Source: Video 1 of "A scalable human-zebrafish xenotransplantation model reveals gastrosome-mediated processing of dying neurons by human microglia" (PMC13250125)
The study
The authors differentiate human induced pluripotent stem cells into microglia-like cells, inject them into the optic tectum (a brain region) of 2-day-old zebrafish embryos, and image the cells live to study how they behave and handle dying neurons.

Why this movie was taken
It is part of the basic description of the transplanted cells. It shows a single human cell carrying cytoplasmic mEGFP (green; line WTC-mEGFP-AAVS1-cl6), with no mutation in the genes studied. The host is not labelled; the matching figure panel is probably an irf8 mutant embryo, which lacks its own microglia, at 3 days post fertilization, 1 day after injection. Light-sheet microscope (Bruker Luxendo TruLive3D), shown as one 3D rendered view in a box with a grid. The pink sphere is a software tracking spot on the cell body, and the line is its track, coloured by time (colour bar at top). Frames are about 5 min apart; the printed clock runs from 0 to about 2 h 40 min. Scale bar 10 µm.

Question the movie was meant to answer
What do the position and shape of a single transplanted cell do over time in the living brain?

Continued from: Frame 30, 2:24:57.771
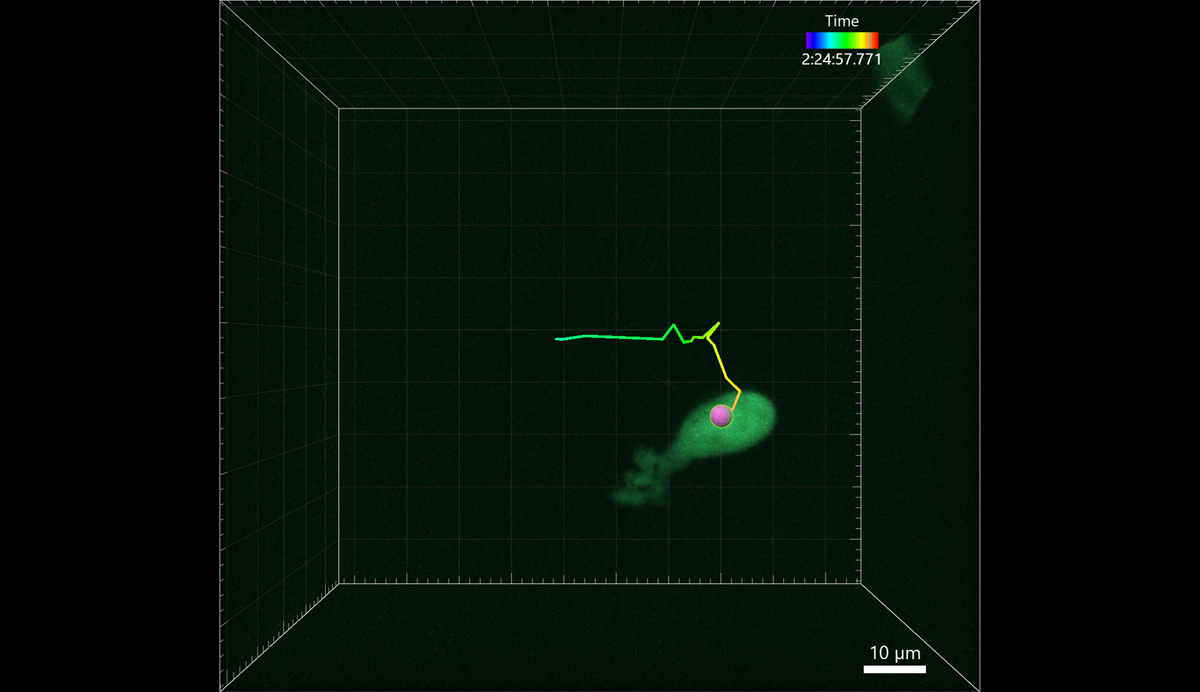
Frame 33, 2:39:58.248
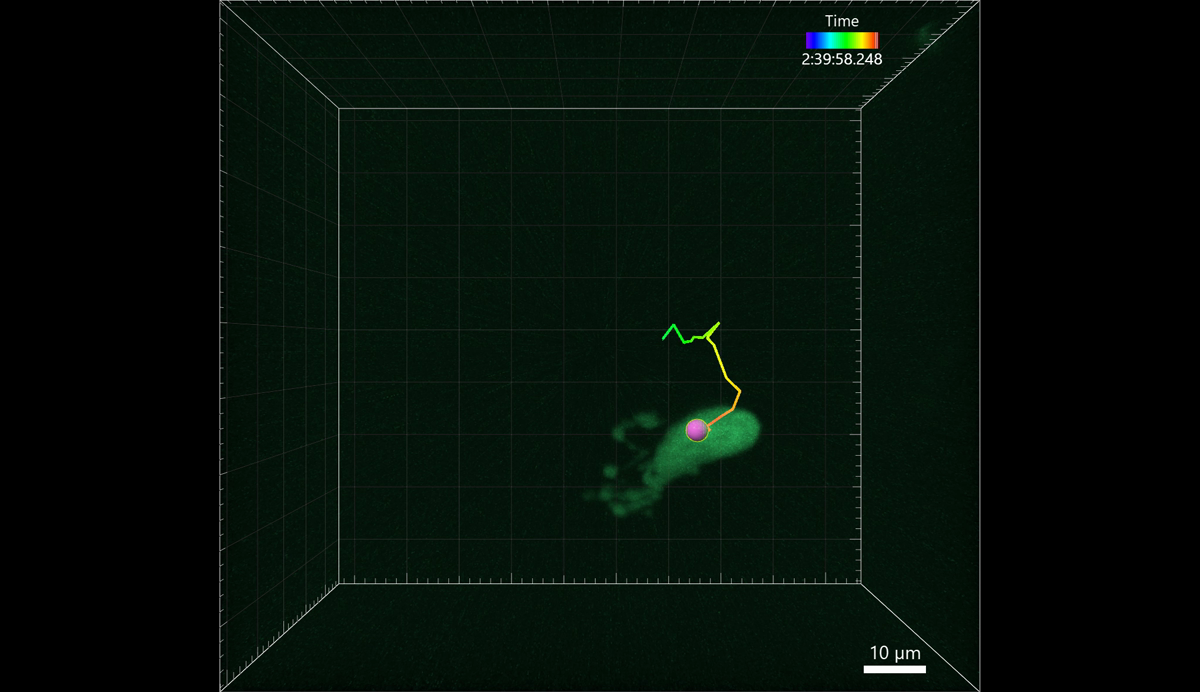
The cell has filled the neck of its winning arm and, with its body close behind the front, gone back to searching. By 2:35 cytoplasm had broadened the neck and turned the teardrop into a thick, elongated body. The body advanced only about 4–5 µm in 15 minutes, mostly in the first five, and the rear followed by about 3 µm, still smooth and free of branches.

The front sent a thin, beaded strand about 6 µm ahead by 2:30, then held roughly that reach. Between 2:35 and 2:40 the compact cluster opened into bent strands, and a new beaded arc appeared beside the forward flank, probably joined to the body by a faint thread. Fast actin assembly, unlabelled here, could build it. The arc partly borders a gap of about 5 µm, perhaps a neighbouring cell being probed or an early cup, but no uptake is visible.

The movie therefore ends in another search, consistent with its repeated probe-then-follow migration. The second mEGFP-positive cell has almost left the imaged volume.

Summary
A human iPSC-derived microglia-like cell moves through the zebrafish tectum by sending out branched processes, keeping one, and bringing its body along it. It began two-ended (0:00), gained a front and rear by 0:20, and advanced slowly until about 0:55 while rebuilding its front. By 1:15 it had turned into a single arm over 30 µm long. Its body then lunged about 11–13 µm in 5 minutes, while the arm's tip drew back slightly. From 1:20 to 2:00 it slowed, probed forward and backward, filled and then abandoned a fan, and rounded up as a new side arm grew. The body entered that arm by 2:10, lost the opposing branch by 2:20, and was elongated with a smooth rear and a searching front by 2:40.

Actin assembly at the front, contraction at the rear and adhesion would explain this cycle, but none was labelled. Microtubules may take part too: zebrafish microglia have them in their thicker branches (PMC9674339). The cue steering the cell is unknown, and no uptake was evident.

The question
The movie answers this clearly for one cell in one projected view, and only partly for transplanted cells generally. The cell was motile: its body ended roughly 40–50 µm from its start, by a bent path with two major turns (0:55–1:20 and 2:00–2:25) and pauses between advances. Its shape changed in almost every 5-minute interval, alternating between branched, compact, elongated and teardrop forms. The frames at 0:00, 0:55, 1:20, 2:10 and 2:40 show this best. Small track zigzags partly reflect where the spot sat within the body. Depth movement and host landmarks cannot be judged. This cell may be unusually mobile: in the paper's companion movie of several transplanted cells (Video 2), five tracked cells ended only about 5–27 µm from their starts over the same clock time, also in projection.

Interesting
1. The body moved into an established arm while its tip held or retracted (1:15–1:20), and side branches stayed nearly fixed in the tissue. One kept a fixed bend until about 1:35 even as its tip grew backward. Adhesions may anchor processes during contraction. The movement is clear; anchoring is moderately likely. Image F-actin, myosin II and adhesion reporters every few seconds, then inhibit myosin or integrins.

2. A fan filling with cytoplasm at 1:40 was dismantled by 2:00 as another arm grew, so early filling did not guarantee commitment. Branches may compete for actin regulators, membrane or local cues. In dendritic cells, microtubule loss in protrusions far from the organizing centre triggers RhoA-driven retraction (PMC7265309), a mechanism worth testing here. The reversal is clear; its mechanism is a guess. Track the centrosome and microtubules, and ablate one branch or activate Rac locally to see whether rivals grow.

3. Loops and folds repeatedly bordered mEGFP-free gaps, some about 5 µm wide (0:40, 2:10, 2:40), without a visible vacuole afterwards. They could be routes around host cells or abandoned phagocytic cups. Large vacuole-like dark spaces do show in one cell of Video 2, in the same type of rendered view, so a large one here would probably have been seen, though a small one could hide. Probing is moderately favoured, but the last gap's fate was not seen. Label neurons, apoptotic cells and phagosomal PI3P, with a membrane marker for thin necks.

